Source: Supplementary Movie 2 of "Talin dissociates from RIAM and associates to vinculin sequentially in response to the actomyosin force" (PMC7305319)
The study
The authors rebuild part of the cell adhesion machinery from purified proteins, without cells. Talin constructs are fixed on disk-shaped micropatterns on glass (designed 5 µm wide, 30 µm apart), and actin plus myosin II can be added to pull on talin through its C-terminal actin-binding domain. They test how this affects talin's partners.

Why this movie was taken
It tests a minimal talin construct carrying the R11 helical bundle, which contains one vinculin-binding site. Top panel: EGFP-vinculin head (Vh, 100 nM) without actomyosin. Middle: Vh with actomyosin (AM; 2.4 µM actin, 50 nM myosin II). Bottom: labelled actin (2% Alexa594) in the actomyosin condition. Colours are a false-colour intensity scale (ImageJ fire: dark blue low, through purple and orange to white high), not different molecules. One image every 30 s, 0 to 2400 s. Scale bar 10 µm.

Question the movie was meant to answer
Does the amount of vinculin head on talin R11 disks differ with and without actomyosin, and how does it relate over time to the actin signal?

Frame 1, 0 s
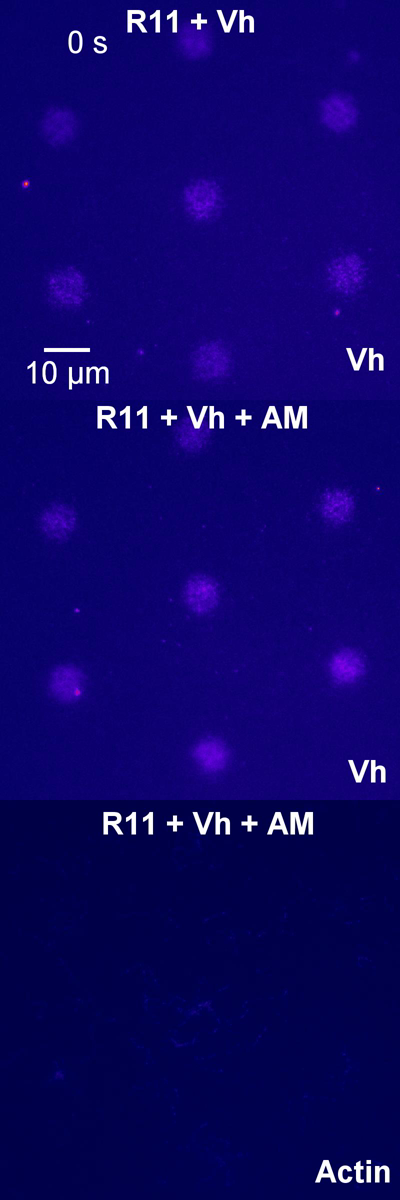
Talin normally links integrins to actin, and its rod is a string of helical bundles that can hide vinculin-binding sites. Here a shortened talin carrying the R11 bundle is fixed to glass in disks, where its C-terminal domain can catch actin filaments. Myosin II sliding those filaments should pull against the anchored talin. In other work, such stretching unfolds rod bundles and exposes the buried helix, which the vinculin head (Vh) then binds. Vh lacks vinculin's tail, so it is free of autoinhibition and cannot bind actin through that tail; its signal on a disk should mainly report accessible talin sites. Comparing disks with and without actomyosin asks whether pulling makes the R11 site available.

At the first time point, Vh is already modestly enriched on the disks in both conditions, on average about 1.4 times higher with actomyosin but overlapping from disk to disk. Some binding therefore precedes any visible actin network. It probably reflects R11 opening spontaneously or molecules partly unfolded by surface attachment, though nonspecific adsorption is also possible. One small, Vh-rich spot sits at the edge of the lower-left actomyosin disk with no actin focus on it, perhaps a protein aggregate. Labelled actin forms only faint, short, scattered filaments, with a loose cluster near the central disk and no dense accumulation on any disk. The network is probably just starting to assemble, so little sustained force on talin is expected yet.

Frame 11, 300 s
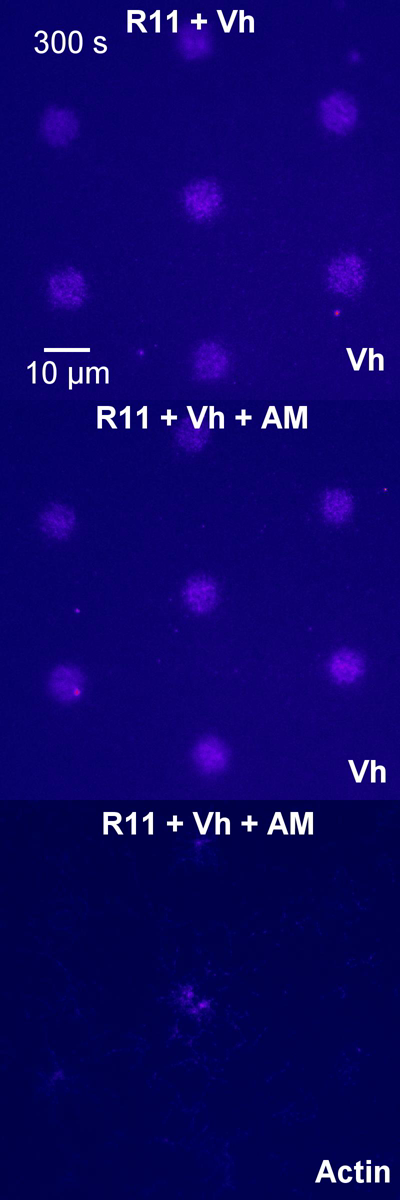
Actomyosin is beginning to gather locally on some of the talin disks, but the vinculin head is not yet responding to it. Around the central disk, the loose filaments seen at the start draw into a few compact actin clumps between about 150 and 210 s, and these then thicken and partly join by 300 s. A second, fainter focus builds up at the uppermost disk, while the other disks show little actin. Filaments condensing into foci suggest myosin II sliding and bundling them while talin's C-terminal domain holds them at the disk. Continued polymerization or landing of filaments from solution could also contribute, and the movie does not separate these.

With actomyosin, Vh on the disks changes by less than about a tenth, even on the central disk where actin is densest. This early, patchy actin has therefore not opened a detectable number of additional R11 sites: either few talins are engaged, or the pull is still too weak or brief. The disks without actomyosin creep upward evenly, by roughly a quarter in these five minutes, probably as Vh slowly binds talin already accessible or sticks to the surface. So this slow loading needs no force.

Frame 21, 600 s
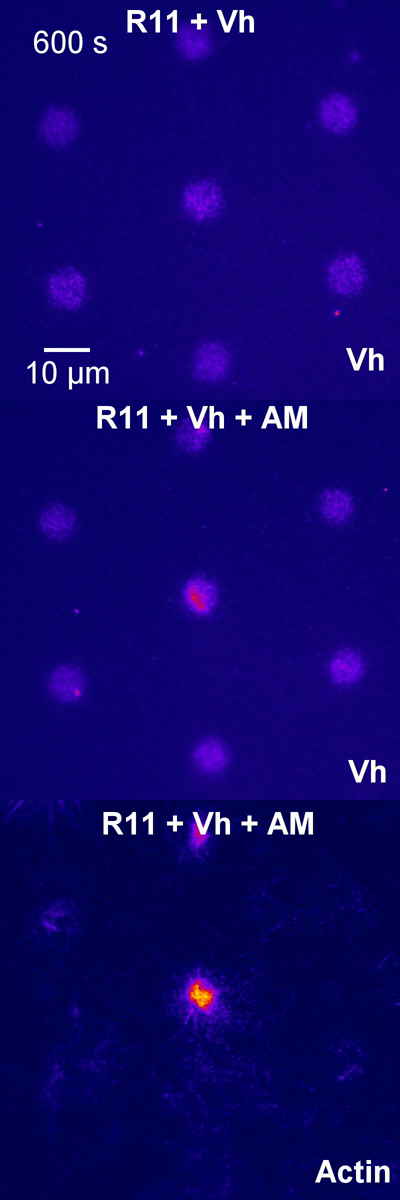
The central disk has now crossed into a state where actomyosin and the vinculin head rise together, as expected if pulling opens R11. Actin there gains slowly until about 450 s, then jumps by 510 s as separate clumps merge into a dense core. By 600 s filaments radiate from this core, like an aster. Myosin II is probably drawing filaments onto talin that holds them, while continued growth supplies more actin.

Vh on that disk first rises around 480 to 510 s, within a frame or two of the actin jump, and has about doubled by 600 s, mostly in a patch within the disk roughly where actin is densest. The uppermost disk does the same on a smaller scale: its faint actin focus condenses from about 450 s, and Vh rises in that same patch from then on while the rest of the disk changes little. The upper-left disk is only starting to collect actin and shows no clear Vh gain. Disks without actomyosin creep up evenly, to about 1.4 times their start, and neighbours with little actin stay near baseline, so time or Vh supply alone does not explain the patchy gains. The likely cause is locally stretched talin exposing its R11 site, although trapping of Vh in dense actin or signal bleed-through is not excluded.

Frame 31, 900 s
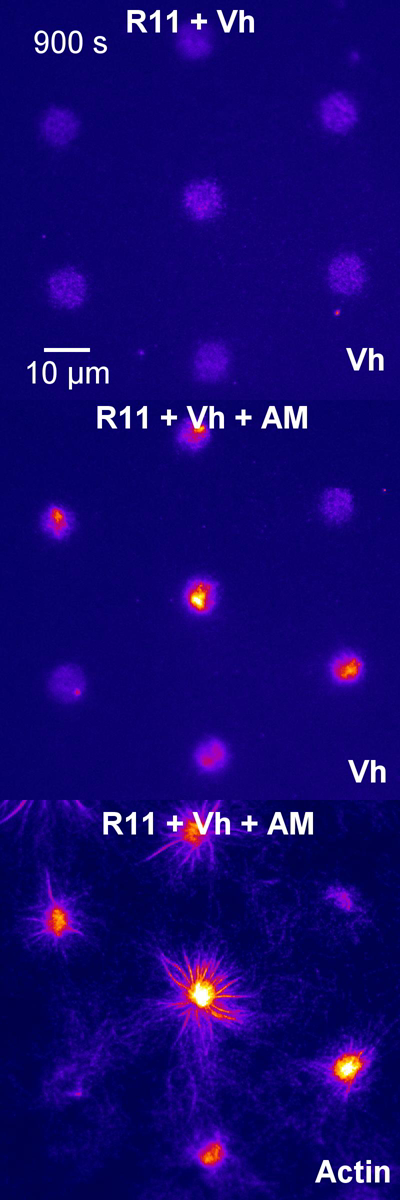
The pulling state has now spread from one disk to most of them, each at its own time, and Vh follows actin disk by disk. The upper-left and lower-right disks gather compact actin cores by about 750 s and show clear Vh gains by 810 s. The bottom disk condenses later, and its Vh has about doubled by 900 s. On the uppermost disk, the Vh patch that began under its actin focus keeps strengthening, and only from about 800 s does Vh climb over the rest of the disk. In each case Vh starts up within about a minute of dense actin forming in the same patch, so dense, probably contractile actin seems to matter more than faint filaments.

The upper-right disk, with thin actin, stays near baseline, as does most of the lower-left disk, where actin is just starting to condense on the Vh-rich edge spot that was there from the start. Disks without actomyosin show only their slow, even rise. The central aster grows long, thick arms, probably through polymerization and myosin bundling. Vh there keeps rising but stays within the disk, without tracing the arms. That weakens bleed-through or general binding to actin and favours newly exposed R11 sites, though trapping in the dense cores remains possible.

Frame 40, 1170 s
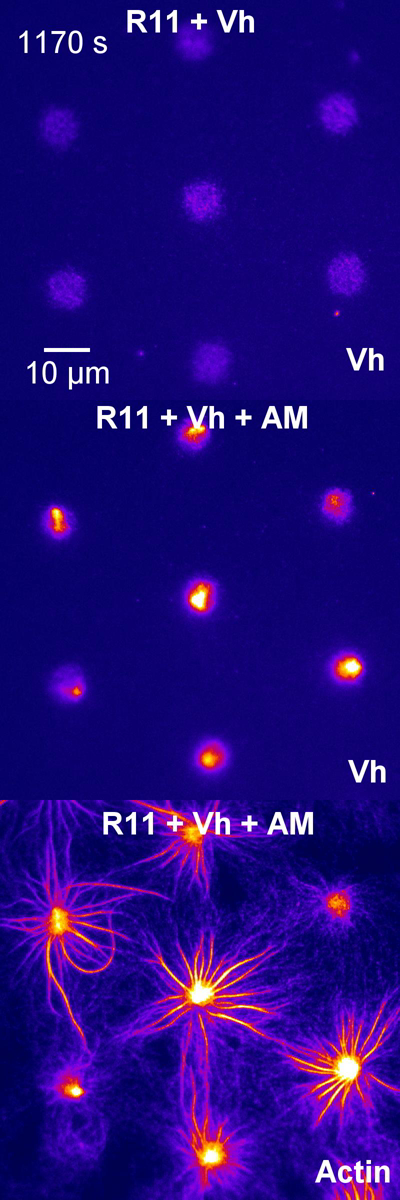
The actomyosin asters are now growing into one another, and the remaining disks are joining the response. The central and lower-right asters extend long cables and are joined by a straight bridge around 1080 s, which suggests tension between them. Cables from the upper-left disk instead curve and loop, so those stretches are probably slack, bent by growth or uneven myosin sliding.

Vh still follows each disk's own core. The bottom and lower-right disks gain strongly. The upper-right disk accumulates actin gradually; its Vh starts to rise around 990 s and has doubled by about 1110 s. On the lower-left disk, actin condenses exactly on the small Vh-rich spot that has sat near the edge since the first frame. Here Vh marked the site before actin arrived, so the spot alone is no sign of force-opened R11; it may be a protein aggregate or a dense talin patch that captured filaments. Only after actin becomes dense there does Vh on the spot climb further, from about 960 to 1020 s, while the rest of the disk rises weakly. That added gain fits local R11 opening, though trapping in dense actin remains possible. Vh stays off the cables, and disks without actomyosin continue their slow, even rise, far below the gains seen here.

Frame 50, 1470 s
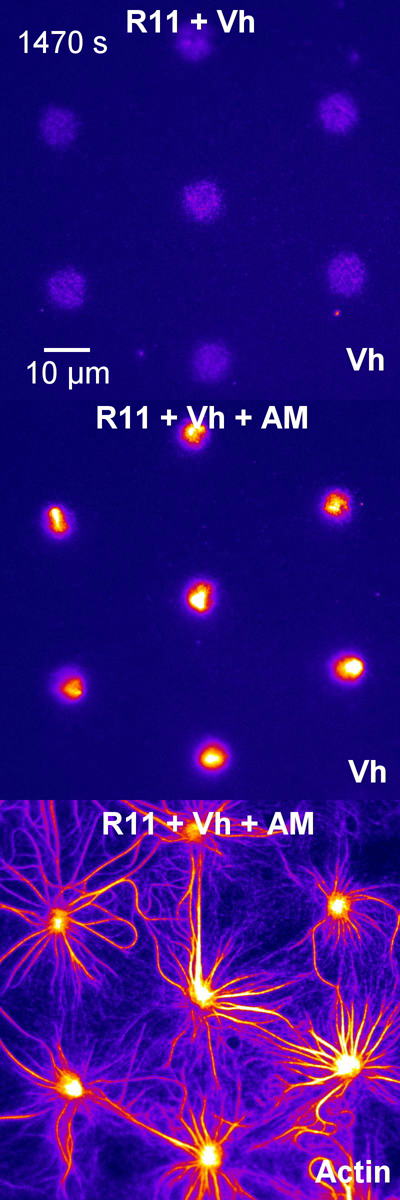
Neighbouring asters now appear to pull on each other, and the network remodels by making and losing connections. Cables joining the central and bottom disks disappear by about 1320 s, and another between the central and lower-left disks separates from the central core. A straight bridge between the bottom and lower-right disks thickens until about 1410 s, then lets go and loosens into bent pieces. Meanwhile a taut bundle joins the central and uppermost disks by 1380 s and persists, and a straight link forms between the bottom and lower-left disks by 1440 s. Myosin tension probably ruptures or detaches some cables, leaving slack pieces to bend.

The late disks catch up: the upper-right and lower-left disks grow full asters and roughly double their Vh, which spreads from the lower-left spot across much of that disk. On the upper-left disk, core actin dips by about 15% between roughly 1290 and 1400 s and then recovers, while Vh keeps climbing. Vh therefore does not simply mirror the actin in the core, which fits Vh held on opened R11; in other work, bound vinculin precludes talin refolding (PMC10354202). The dip is small, however, and continued pulling by the remaining filaments is equally possible. Disks without actomyosin rise only slightly.

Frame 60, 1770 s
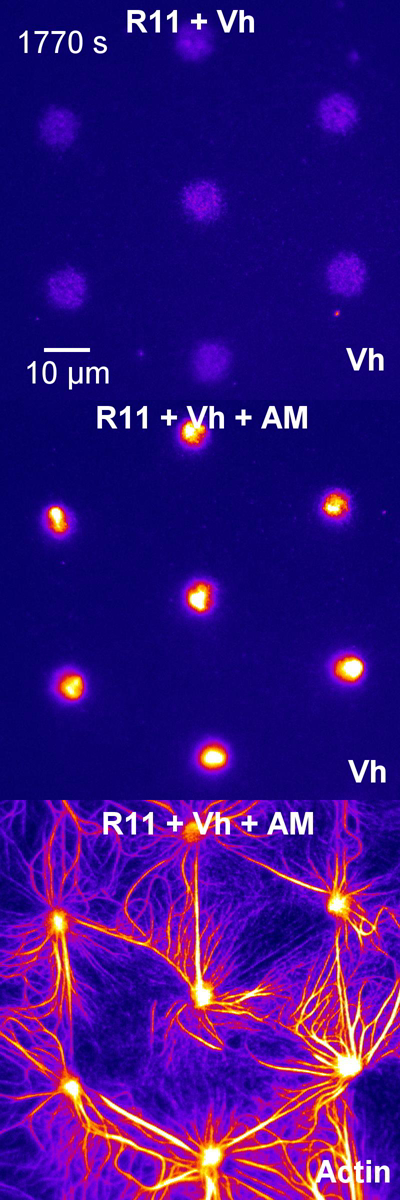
The actomyosin network is now rewiring from separate asters into thick cables linking neighbouring disks, while Vh binding slows on most disks but keeps going. The central-to-lower-right bridge is still there around 1590 s but is lost by 1620 s, as cables between the upper-right and lower-right disks strengthen and a straight cable comes to join the uppermost and upper-right disks. Fine arms of the upper-left aster gather into a bundle toward the lower-left disk. A thick, bowed cable from the upper-left disk, prominent at 1680 to 1710 s, is gone by 1770 s, when a straighter link runs to the central disk. Myosin probably zips filaments together and pulls slack out until weak connections fail.

Vh shows no drop that matches this turnover. It grows by about half on the lower-left disk and by roughly 10 to 20% on most others, even as the core of the uppermost disk loses actin late on. Much of the gain lies outside the first bright patch, so R11 sites across more of each disk are probably being opened and filled rather than all being occupied already. The central disk gains least, but saturated display in its core could hide further rise. Disks without actomyosin remain far lower.

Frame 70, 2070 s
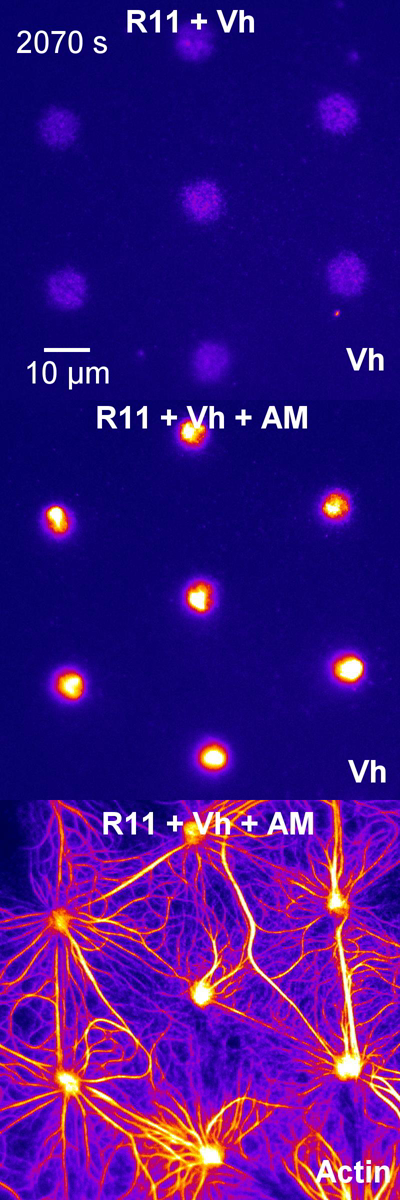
The actomyosin network keeps breaking and re-forming its links, while Vh on most disks creeps upward regardless. The long bundle between the central and uppermost disks, taut at 1770 s, is lost by 1800 s, leaving a shorter arm on the central core. Cables then thicken between the central and lower-right disks, but by 1890 to 1920 s they have gathered into one thick cable held at the lower-right disk, its other end apparently free. That cable reaches the uppermost disk by about 1980 s, straightens by 2010 s, and is kinked from 2040 s where side filaments join it, probably pulling sideways. Cables between the upper-right and lower-right disks also merge into one straight bundle, as expected from myosin zippering.

The central disk loses major cables and about a fifth of its actin around 1800 s, and the upper-left core twice loses a similar share. Yet Vh on the central disk holds and on the upper-left disk rises by more than a tenth; the lower-left and lower-right disks gain too. This fits Vh held on opened R11 while further sites fill, although short remaining filaments could still pull and display saturation hides change in the brightest cores. Disks without actomyosin stay far lower, still rising slightly.

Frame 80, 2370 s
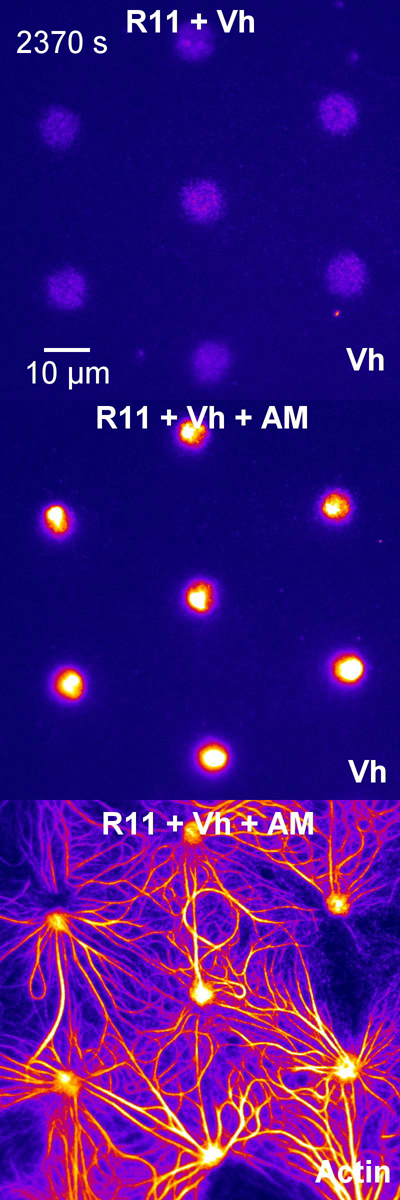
Myosin-driven actin keeps rupturing and re-forming its links, now sweeping some areas between disks almost clear of filaments, while Vh never falls with them. The kinked cable between the uppermost and lower-right disks is lost by 2130 s, and a straight, probably taut bundle joins the uppermost and central disks by 2160 s and persists. The upper-right to lower-right bundle splays, gathers into one straight cable at 2160 s, then fails by 2190 s, leaving a dark gap. Loose strands partly refill it until about 2280 s, but by 2370 s it is nearly actin-free again, probably because contraction pulled filaments away faster than new ones filled in. A thick bundle between the lower-left and bottom disks also fails by 2190 s, leaving a slack loop. Cables between the central and lower-right disks meanwhile strengthen, then loosen into several strands.

The upper-right disk loses its main cable and roughly a quarter of its disk actin, and the bottom core loses about a third by 2220 s before recovering, yet Vh on both rises by about a tenth. This again fits retention on opened R11, although remaining filaments may still pull and display saturation limits comparison. Disks without actomyosin have about doubled from their start but remain several times dimmer, so the large Vh gain depends on actomyosin, while its persistence does not track each cable.

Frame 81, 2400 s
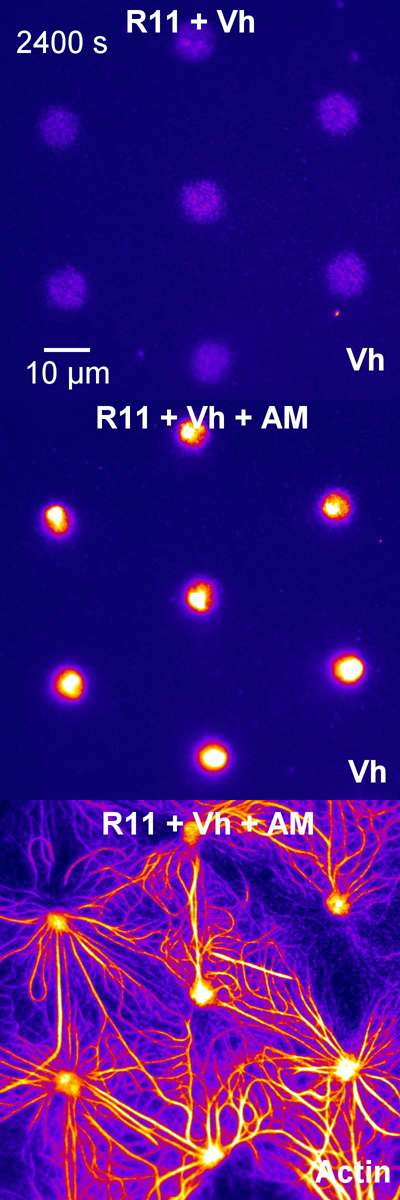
Myosin is probably pulling slack out of the actin network in this last half-minute, while Vh again stays put. The wide actin loop between the uppermost and central disks disappears as the bundle joining those disks thickens, so zippering may have drawn in part of it. The bowed cable from the upper-left toward the lower-left disk straightens, as expected under rising tension. The hooked cable beside the central core opens into curved strands, and a thick, straight cable now lies just beyond it without visibly joining the core. It could be a straightened remnant of a failed link.

None of this visibly changes Vh on the disks, although display saturation could hide small shifts. Over the whole movie, Vh rose with or just after dense actin at each disk, ending at least 7 to 12 times above its start, against about a doubling without actomyosin. This supports force-opened R11 capturing Vh and holding it through cable turnover, but force and R11 unfolding were not measured directly.

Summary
Talin fixed on disks catches actin filaments through its C-terminal domain, and myosin II probably pulls on them. At 0 s, vinculin head (Vh) is modestly bound with and without actomyosin, so some R11 sites may already be accessible, although nonspecific adsorption could contribute. Actin first gathers thinly around the central disk (150–300 s) with no Vh gain. From about 480 s a dense actin core forms there, and Vh rises in a patch beneath it; a smaller patch on the uppermost disk follows the same course from about 450 s. Other disks respond separately between about 660 and 1000 s, each as its own dense core develops. Asters then link into cables that straighten, merge, fail and re-form until 2400 s, while Vh climbs more slowly and spreads across the disks without falling. Vh remains on the disks and off the cables. Disks without actomyosin rise slowly and evenly, only about doubling. This fits force opening R11, with Vh capturing the exposed helix and remaining bound, though neither force nor unfolding was measured.

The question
Yes, the amount differs: with actomyosin, Vh ends at least 7 to 12 times above its start on every visible disk, against about 2 times without. At 600 s only the central disk and a patch on the uppermost one show a clear gain; at 1470 s all seven are raised, and the difference persists to 2400 s. Within a patch, Vh starts to rise within about a minute of dense actin forming, whereas faint actin can sit there for minutes without effect. Later Vh keeps rising or holds while core actin fluctuates. The answer is clear in direction, but late gains are lower limits because the brightest cores saturate the display. It answers the mechanism only partly: adding actin and myosin together does not isolate pulling from filament binding or trapping. A companion movie helps: talin R7–R8 disks with equally saturated actin cores gain at most about 1.6 times, and that gain falls again as actin thins, so trapping or bleed-through alone probably cannot explain the R11 gain.

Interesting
First, thin actin foci on the central and uppermost disks leave Vh unchanged for about four minutes, and then Vh rises almost together with the dense core. R11 opening may need a threshold of force or engaged filaments. The timing is clear, its cause uncertain; adding myosin after actin, or varying its dose, with force sensors in talin would test this.

Second, Vh gains begin in patches within disks. On the lower-left disk a small Vh-rich spot is present from the first frame, more than ten minutes before actin condenses exactly there, and Vh then spreads from it. The order suggests the spot captured filaments, perhaps as an aggregate; R11 can self-associate in other work (PMC13752342). This is one disk, so confidence is low; labelled talin would show whether such spots are talin-dense and give Vh per talin.

Third, Vh keeps rising when the upper-left, upper-right and bottom cores lose a fifth to a third of their actin. Bound vinculin may keep talin from refolding, as shown for other talin bundles (PMC10354202), or remaining filaments may still pull. Persistence is clear, but locking is only plausible. Photobleaching recovery and Vh washout after severing actin, with unsaturated imaging, would separate stable binding from continued exchange and pulling.

